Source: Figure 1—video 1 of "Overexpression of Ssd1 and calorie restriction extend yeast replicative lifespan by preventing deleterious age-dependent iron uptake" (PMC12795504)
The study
The authors hold single budding yeast (Saccharomyces cerevisiae) mother cells in microfluidic traps, film them through their replicative lifespan (the number of divisions before death), and test how the mRNA-binding protein Ssd1, calorie restriction and iron handling relate to lifespan.

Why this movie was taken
It belongs to a set comparing cells with Ssd1-GFP at its normal level (SSD1-GFP, own promoter, the control) with cells overexpressing it (GPD1 promoter). The caption is incomplete; from the file order and the frames, this is most likely the bright-field movie of the control cell, with the GFP fluorescence in a companion file. It is a single grey panel, so Ssd1-GFP is not visible here. The methods give 60x imaging for lifespan runs with fluorescence, one time point every 20 min for up to 96 h; the file repeats frames (about 113 distinct). No clock, division count or scale bar is visible in the two frames checked.

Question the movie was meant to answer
How does a trapped cell with normal Ssd1 levels bud, divide and change in appearance over its lifespan, as a reference for the matching Ssd1-GFP images?

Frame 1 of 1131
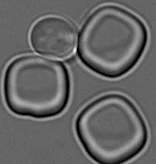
The system is one budding yeast mother cell, held by flowing medium against the gap between two microfluidic posts; the three rounded blocks are posts, not cells. In each cycle a yeast mother commits to division at Start, polarises actin and secretion toward one site on her cortex, and builds a bud there. The bud receives a nucleus, and septation separates it. The mother keeps most of her old wall, a new bud scar and, as known from other work, ageing factors such as extrachromosomal rDNA circles, while the daughter is largely reset. Because flow should carry daughters away, the same mother can be followed until she stops dividing and dies. Ssd1 binds mRNAs, many encoding cell-wall proteins, and restrains their translation. This cell probably carries it at its normal level, giving the reference for overexpression, although bright-field contrast cannot show the protein.

At the start the cell appears alive and turgid: her wall is smooth and rounded, flattening only where she presses on the posts, and her cytoplasm is faintly mottled without an obvious large vacuole. No clear bud is visible, so she is probably in G1, although a small bud could hide at the bright contact point in the gap. Her starting age cannot be read from this frame.

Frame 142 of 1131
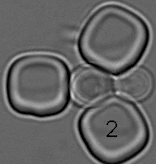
The followed cell was born in this interval: the cell I called the mother was her parent, so she starts at replicative age zero. The parent pushed a bud through the gap, and that bud enlarged inside the trap until the posts shaped it. The parent then disappeared from the gap, presumably washed off after septation, leaving the daughter enclosed.

The newborn passed through G1 and budded out of the opposite opening. Her first large bud came and went, and a second now fills the exit. The on-screen 2 matches this second daughter, though it may score buds or completed divisions. At roughly 20 min per distinct image, the two large-bud stages lie about 1.5 h apart, a normal young-cell cycle.

Both buds leave by the same side, so her polarity site probably stayed near that opening, where flow can clear daughters. A dark band crosses the neck, but bright field cannot show whether cytokinesis is finished.

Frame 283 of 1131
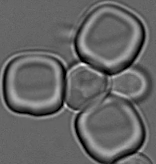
The mother is cycling steadily as a young cell. Since the second daughter she has carried a third bud from small to large, then made a fourth and a fifth, and a sixth is probably at medium size now. The counter's 3, 4 and 5 appear beside large buds, each 80 min after the one before, supporting a tally of daughters and showing no sign of slowing. A new bud usually stands at the outlet within one image of the last daughter leaving, so G1 is short.

Every bud leaves by the same opening. Bud-site cues left by the last division probably keep Cdc42 polarising next to the old scar, although confinement by the posts may also favour that outlet.

The mother herself grows little while she builds these daughters: her outline enlarges by only a few per cent, as expected when secretion goes mainly into the bud. Her wall now looks flatter against the posts, with turgor pressing it outward, though a focus shift sharpens the outline and probably explains much of that. A smooth, rounded area inside her, opposite the bud, is probably a vacuole, but bright field cannot confirm it.

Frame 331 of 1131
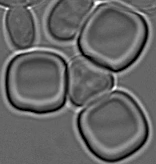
The mother completes two more cycles and is again unbudded, with no sign of slowing. Her sixth bud grew to full size and left. One image later a tiny new bud already stood at the same outlet; it swelled quickly into the seventh daughter, which has now gone too. The two large-bud stages are about an hour apart at 20 min per image, in line with her earlier pace.

That quick re-budding implies a very short G1. In other work, mothers already exceed the size needed for Start, so Cln3–Cdk1 can release the G1/S programme soon after division. The repeated outlet again fits polarity cues beside the last scar.

Her wall now bows into the empty opening, probably pushed by turgor. Her interior shows several rounded patches instead of one smooth area, perhaps vacuole lobes, though focus has shifted, so my earlier single vacuole is uncertain.

Other yeast, one probably carrying a lengthening bud, have settled beside the posts and could crowd the trap.

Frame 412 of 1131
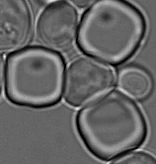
The mother completes another cycle and is well into the next, still with no clear slowing. Her eighth bud appears at the usual outlet, enlarges beside the counter's 8 and is then replaced by a tiny ninth bud, which is now a sizeable, rounded daughter. The two bud emergences are about 80 min apart, within the 20 min sampling of her earlier pace. Her unbudded phase is again brief, so Start probably still fires soon after division.

The ninth bud looks narrow and oval at first, then round. In other work, polarised secretion first extends the bud tip, then rising Clb–Cdk1 activity spreads growth over the whole bud surface; that switch could explain the shape, although the bud lies partly out of focus.

The mother bulges a little further into the openings, consistent with slight net growth. Her mottled interior shows no clear vacuole enlargement. Neighbours now crowd the upstream side, including a very large, granular cell, but they have not displaced her.

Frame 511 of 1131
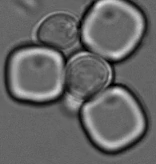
The mother keeps dividing at her young pace, then changes her budding direction. Her ninth daughter leaves, a tiny tenth bud emerges at the usual outlet and grows large beside the counter's 10, and an eleventh follows there beside 11. Those two large-bud stages are about 80 min apart, so eleven daughters bring no clear slowing.

Between two images the eleventh bud goes, presumably separated and washed off, and most crowding neighbours vanish with it, probably swept away by a flow disturbance; one neighbour stays in the upstream gap. The mother has rounded up and fills the other openings less. One image later a short, out-of-focus protrusion sits against her in the downstream opening that the neighbours had blocked, which she has not budded through before. It is probably her twelfth bud, although a lodged small cell is possible. If it is a bud, the disturbance may have rotated her, moving the old scar region and its polarity cues; trapped mothers in other devices do rotate under flow (PMC8973578). Alternatively, she chose a new site. Her smoother interior coincides with a focus shift, so it is not evidence of ageing.

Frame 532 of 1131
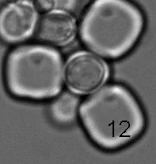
The short protrusion was the twelfth bud, not a lodged cell: over two image steps, about 40 min, it enlarges steadily into a rounded daughter, and the counter now reads 12, about 80 min after 11. The mother is therefore still entering the cycle promptly and supplying membrane and wall material fast enough to build a daughter at her earlier rate, with no sign of slowing. That leaves a changed bud site likely, but rotation and a new polarity choice remain indistinguishable.

The mother does not enlarge while the bud swells, as expected when secretion goes mainly into the bud; her outline looks somewhat smaller, but focus has moved. Her wall now closes smoothly on the bud side, where she tapered toward it before. The connection could be ending at septation, or the narrow neck may simply lie out of focus with the bud, so I would not call division complete.

Her cytoplasm stays finely mottled, without a clearly enlarged vacuole. Other yeast have again gathered upstream, but she remains firmly trapped.

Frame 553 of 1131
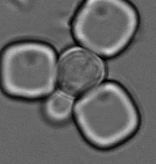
The mother finishes the twelfth cycle and has probably already launched a thirteenth. Her twelfth daughter leaves the outlet within one image step, presumably after septation, and a step later a rounded body nearly the size of that daughter sits in the same place. If it is a bud, about 20 min is fast for that much growth, so it probably began as a small bud hidden under her edge, with Start again firing soon after division. No counter confirms it, and a lodged cell remains possible: the sharp double line between them is broader than a typical bud neck and may be two walls pressed together.

Budding twice at this new outlet would fit polarity cues beside the latest scar, whether she rotated or chose a new site.

She now looks wider and tapers into the outlet. Slight growth may contribute, but shifting position or focus probably explains most of so quick a change. The upstream neighbours have gone, yet she stays trapped and intact.

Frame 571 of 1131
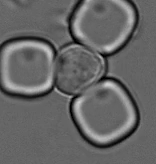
The mother completes her thirteenth cycle and is again unbudded. The body at the outlet enlarged outward over one image step, about 20 min, and the counter reads 13 beside it, so it was most likely the thirteenth bud rather than the lodged cell I allowed for. By the next image it is gone. The large-bud stages of daughters 12 and 13 lie about 60 min apart, so she still shows no slowing.

Release probably followed septation. In other work, the daughter's Ace2 programme makes enzymes, including the chitinase Cts1, that digest the septum from her side, after which flow could carry her off. The mother's smooth, unbroken wall shows that she closed and survived the separation. It now bows into the vacated outlet, probably pushed by turgor.

No new bud is visible, so she is probably in G1, though a tiny one could be hidden. Her cytoplasm looks more granular, with small dark spots that could be vacuolar contents or other organelles, but focus has changed, so this is not evidence of ageing.

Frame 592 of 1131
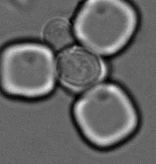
The mother has re-entered the cycle and is probably building her fourteenth bud, at yet another site. One image after she looked unbudded, a small rounded body sits against her in the upstream gap, and about 20 min later it is clearly wider and bulges further out. Such steady enlargement favours a bud over a settled neighbour, although no counter confirms it and the posts' dark edges hide the neck. Her first eleven daughters left by one outlet and the next two by the downstream one, so this is the third direction in four divisions. Either her polarity cues no longer hold the next bud beside the last scar, or she keeps turning in the trap; the frames cannot separate these.

The bud may have been starting, unseen, in the previous image, so G1 was again short. It appears about 60 min after the thirteenth bud was first seen, with no slowing.

The round outline suggests that growth is spread over the bud surface. Expansion needs new wall: in other work, the kinase Cbk1 phosphorylates Ssd1 and relieves its repression of wall-protein mRNAs (PMC3897418), and that may be helping here, though bright field cannot show it.

The mother's interior now shows curved bands and a few dark spots, but focus has shifted, so neither these nor her seemingly smaller outline indicates ageing.

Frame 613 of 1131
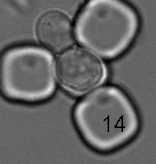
The body at the outlet was indeed the fourteenth bud: over about 40 min the mother enlarges it steadily into a daughter approaching her own width, and the counter reads 14. The bud expands outward into the open medium but stays tapered where the posts confine it, as expected if turgor stretches newly made wall wherever there is room.

The 13 and 14 counter images lie about 100 min apart, against roughly 80 min for most earlier cycles. Yet this bud was first seen only about 60 min after the thirteenth, so Start was not late. It has been visible for about an hour and is larger when counted, so any extra time lies in the budded phase. With 20 min sampling, one such cycle is not yet evidence of ageing.

The daughter now contains a small dark spot and a paler patch, perhaps inherited organelles such as vacuole. A dark boundary separates her from the mother, but bright field cannot show whether the septum is complete. The mother stays intact; her brighter internal patches may only reflect focus.

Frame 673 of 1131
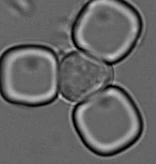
The mother completes her fifteenth cycle, and the delay hinted at earlier now looks more convincing. Her fourteenth daughter leaves within one image step. She is unbudded for one image, then grows a bud at the same outlet through three more steps, until the counter reads 15; by the next image that daughter has gone too, presumably after septation. The 14 and 15 counters are again about 100 min apart, and so are the emergences of these two buds, so this cycle modestly exceeds her earlier pace of roughly 80 min. The visible bud phase takes at least an hour and G1 remains short, so the extra time still seems to lie mainly in budded growth or mitosis. In other work, cycles lengthen late in life, but nothing here identifies a cause.

Her wall progressively bulges into the opening opposite, probably through net growth and turgor, although focus has changed; without a visible neck, I would not call it a bud. A small dark body at the usual outlet could be an emerging sixteenth bud or debris.

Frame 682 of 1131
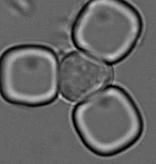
The mother shows no change here. These two frames match down to the fine mottling of her cytoplasm and the blurred neighbour upstream, so they are almost certainly the same time point repeated in the file. No biological time has been sampled, and her stillness is not evidence of a pause, a longer G1 or arrest.

Her state is therefore as before: intact and turgid, with her wall bowing into both openings between the posts, and no bud that can be confirmed since the fifteenth daughter left. She is probably in G1 or just past Start. The small dark body at the usual outlet has not grown, but with no elapsed time this cannot separate an emerging sixteenth bud from debris. Growth there in the next distinct image would favour a bud.

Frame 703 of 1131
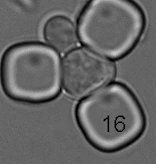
The mother completes most of a sixteenth cycle and recovers her earlier pace. The dark body at the usual outlet was probably an emerging bud rather than debris: a small rounded bud stands there one image later and enlarges steadily for about 40 min into a large daughter, where the counter reads 16. Start therefore probably fired around the time the fifteenth daughter left, leaving almost no visible unbudded phase.

The 15 and 16 counters lie about 80 min apart, her usual young interval, against roughly 100 min for the two cycles before. I called that delay more convincing, but it now looks like fluctuation around the 20 min sampling, or a transient slowing, rather than a progressive ageing decline.

The daughter swells round in the open medium but narrows between the posts, again fitting turgor stretching new wall where there is space. A pale band and dark line separate her from the mother, perhaps a forming septum, though bright field cannot settle it. The mother's opposite bulge has not grown into a bud, and her mottled cytoplasm shows no clear deterioration.

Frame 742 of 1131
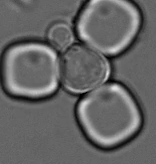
The mother releases her sixteenth daughter and has already started the seventeenth bud. Daughter 16 enlarges for one more image, then sits displaced from the outlet and turned sideways, while a small body occupies the gap between the two cells. That body stays and enlarges after the daughter is swept away, so it most likely belongs to the mother rather than the daughter.

Re-budding before the daughter has left implies that Start fired very soon after mitotic exit, and the expanding bud may have helped push her sister aside. In other work, Bud3, Bud4 and Axl2 mark the recent division site in haploids and recruit Cdc42 beside it. The repeated outlet fits this, though the posts still favour it. Daughter 16's further growth also suggests that the earlier pale band was not a finished septum, and that the counter scores large buds before release.

Dark spots near the mother's bud side may be organelles, but focus has shifted. She shows no clear slowing or decline.

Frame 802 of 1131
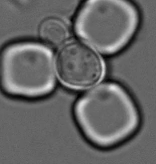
The mother completes her seventeenth daughter and is probably well into building an eighteenth. Bud 17 enlarges beside the counter's 17, confirming my earlier assignment, and is then gone, presumably separated and washed off. She is unbudded in one image and next shows only a thin crescent at the outlet, perhaps the start of bud emergence. One image later a small rounded body stands there, and it widens markedly in about 20 min. A bud is most likely, though no counter confirms it and the pale double band between them could be two pressed walls. The last two images appear identical, so they give no evidence of stalled growth.

Counters 16 and 17 are about 100 min apart, longer than her young cycles of roughly 80 min. If the body is a bud, it followed bud 17 by 100-120 min, partly because she spent about 20-40 min without a clear bud. That is a longer pause than her usual prompt re-budding, though one cycle cannot show a trend.

Several discrete dark round spots now appear in her cytoplasm, possibly lipid droplets or vacuolar granules. They sharpen within one step as focus changes, so they cannot yet be called age-related.

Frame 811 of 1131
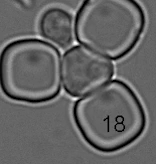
The body at the outlet was indeed the eighteenth bud, not a lodged cell: the mother enlarges it over two image steps, about 40 min, into a large daughter, and the counter now reads 18. She can therefore still complete Start, polarise secretion and sustain wall expansion at this age. This counter comes about 120 min after 17, her longest interval so far against roughly 80 min when young. A clear bud was visible for only about an hour of it, so a later start to budding contributes, rather than slow bud growth alone.

The daughter is broad outside and narrows between the posts toward the mother. A dark boundary separates the two cells, but bright field cannot show whether a septum is complete.

The mother's dark round spots disappear in one step while the posts keep nearly the same contrast. They were probably mobile granules or droplets, or lay in a thin focal plane, rather than a lasting deposit. After a larger focus shift, a rounded body with a darker centre appears near the side opening, perhaps her nucleus or a vacuole. Her wall remains intact and bows into the openings, consistent with turgor.

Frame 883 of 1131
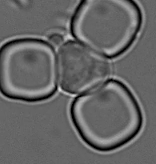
The mother completes her nineteenth daughter and has probably begun a twentieth bud after an unusually long pause. Daughter 18 first lies displaced and turned sideways, with a small new bud already between her and the mother. As with bud 17, Start must have fired very soon after mitotic exit, and the new bud may have helped push her sister aside. After daughter 18 leaves, bud 19 enlarges steadily until the counter reads 19, about 80 min after 18, then goes, presumably after septation.

She then stays unbudded for two images, about 40 min, before a small rounded body appears at the usual outlet. Its place and timing favour a bud, though its growth is not yet shown. If so, it follows bud 19 by about 120 min, against 80 min when she was young, and the extra time lies largely in the unbudded phase. In other work, budding intervals lengthen and vary more in the last few divisions (PMC3493551), and this alternation of prompt and late budding is compatible with that.

Her wall reaches slightly further into the side opening, consistent with net growth and turgor, but its edge is now faint and doubled, perhaps out of focus. The earlier dark-centred body does not persist, so it is weak evidence for a nucleus or vacuole.

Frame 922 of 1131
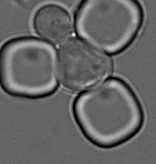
The small body at the outlet was the twentieth bud. The mother feeds it for about an hour, three image steps, and it becomes a large, round daughter. Its diameter gains shrink with each step, yet as a rough sphere its volume rises almost evenly. This fits a steady supply of membrane and wall material spread over a growing surface. At this age, then, she still sustains secretion and wall building without visible failure. The last images match, so they do not show growth stopping.

No dark boundary clearly crosses the junction, so mitosis or cytokinesis may be unfinished, though the gap hides the neck. The counter has not yet scored 20, so this cycle's length is still open.

Her side bulge now has one sharp edge and extends little, if at all, further, so the earlier doubled edge was probably focus. The broad inner boundary is gone, and dark spots have shifted toward the side opening. They could be mobile granules, droplets or vacuolar contents. Similar spots lie in the daughter, so they are not specific to the ageing mother.

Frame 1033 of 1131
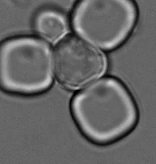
The mother completes her twentieth cycle, makes a twenty-first daughter and starts a twenty-second, and her cycles are now clearly slower. The counter reads 20 beside the large twentieth bud; that daughter leaves, and the mother's closed wall bows into the outlet. A small bud emerges there one image later, enlarges beside the counter's 21 and goes. Neighbouring yeast then crowd the upstream side while the outlet stays empty for three images, about an hour. A bright wedge lies between neighbour and mother in the next image, and once the crowd clears a small rounded body stands there and enlarges. That growth makes it most likely bud 22 rather than a lodged cell, though no counter confirms it yet.

Buds 20 and 21 emerged about 120 min apart, and buds 21 and 22 about 140-160 min apart, nearly twice her young interval. Much of the latest delay falls while she is unbudded, so a longer G1 is likely, though a small bud could hide under the crowd. In other work, cells past an abrupt senescence entry point show extended G1, low Cln1 and continued growth (PMC10464983); her outline is still enlarging, but this movie carries no marker of that transition.

The mother stays intact. Her cytoplasm looks more granular and her side bulge doubly outlined, but focus has shifted.

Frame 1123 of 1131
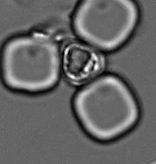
The mother dies after completing her twenty-second daughter. The counter's 22 beside the enlarging bud confirms that daughter. The bud leaves, presumably after septation, and she stays unbudded for three images, about an hour, still turgid and filling the trap, so death probably comes in G1.

Then, within one 20 min step, she collapses. Her outline shrinks by nearly half in area, her contents condense into a dark core with bright, refractile bodies, and the posts spring back toward the trap centre, as if released from her pressure. In the matching Ssd1-GFP file her fluorescence drops to about 40% at the same step although she has shrunk. Together these fit loss of plasma-membrane integrity: solutes, water and protein escape, turgor falls and the stretched wall recoils. Ragged material appears at the bud outlet at that moment and is brightly fluorescent, so it may be leaked contents from a rupture there, though caught debris is not excluded. Her shape then barely changes for about an hour, as expected of a corpse.

The collapse is abrupt, but it follows a slowdown: her last budding intervals were about 120-160 min against 80 min when young. Her late daughters were round, unlike the elongated ones of one ageing route known from other work, and the cause, including any wall failure, remains open.

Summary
A yeast mother divides asymmetrically: she directs secretion into one bud, septates, and keeps her old wall and, as known from other work, ageing factors. Times assume 20 min per distinct image. The trapped parent in frame 1 left a newborn daughter in the trap by about 1.7 h, and that daughter became the cell followed. She made 22 daughters. Her first twelve or so budding cycles took about 80 min with short unbudded phases, reaching 14 daughters by about 20 h. Intervals then fluctuated between 80 and 120 min, and the last three buds came about 120, 120 and 140–160 min after their predecessors. Bud growth slowed little; the unbudded phase, usually 20 min or less when young, often reached 40 min and finally about an hour. Her outline roughly doubled in area, and turgor pressed her wall into the gaps and against the posts. At roughly 36 h, about an hour after her last daughter left and while apparently unbudded, she collapsed within one 20 min step: she shrank, her contents condensed into a dark core with refractile bodies (frame 1123), and the posts sprang inward. That fits membrane failure and loss of turgor. Her shape then barely changed.

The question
The movie answers this partly. It clearly shows one cell's history: birth in the trap (frames 1–142), regular budding with round daughters (14 in frame 613, 18 being built around frame 802), a late lengthening of cycles to about one and a half to two times the young interval, and abrupt collapse (by frame 1123) after 22 counted daughters. Her interior changed little in any way separable from focus. The counter scores large buds, and some necks and septa are hidden, so exact division times are uncertain. The companion fluorescence file has the same trap and events and is labelled SSD1-GFP, so this is the control; Ssd1-GFP itself is invisible in bright field. One cell gives neither a typical lifespan nor any effect of Ssd1; that needs overexpression cells and many replicates.

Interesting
1. Death came abruptly while unbudded, after a few slowed cycles with round daughters. It could reflect sudden wall or membrane failure in a long G1. The companion file supports leakage: cell fluorescence fell to about 40% in the collapse step, and a fluorescent streak appeared at the bud outlet. What failed first is unknown. Propidium iodide, a Whi5 reporter and osmotic support would test integrity, phase and wall failure.

2. New buds stood beside daughters 16 and 18 before these left. Start probably fires before physical separation, so release may lag cytokinesis. I am fairly confident of the overlap. Whi5, a septin marker and faster imaging would time each step, and a *cts1* mutant would test septum digestion.

3. The budding side changed twice. Buds 1–11 left by one outlet, buds 12 and 13 by the downstream opening, and buds 14–22 by the upstream gap. The first change followed a disturbance that swept neighbours away; the second came at bud 14 (frame 592) without an obvious one. The cell upstream in frame 511 was a neighbour, since bud 11 had been on the other outlet. Rotation, which trapped mothers undergo in another device (PMC8973578), or a new polarity choice could explain this; calcofluor-stained scars with a Cdc42 reporter would separate them.

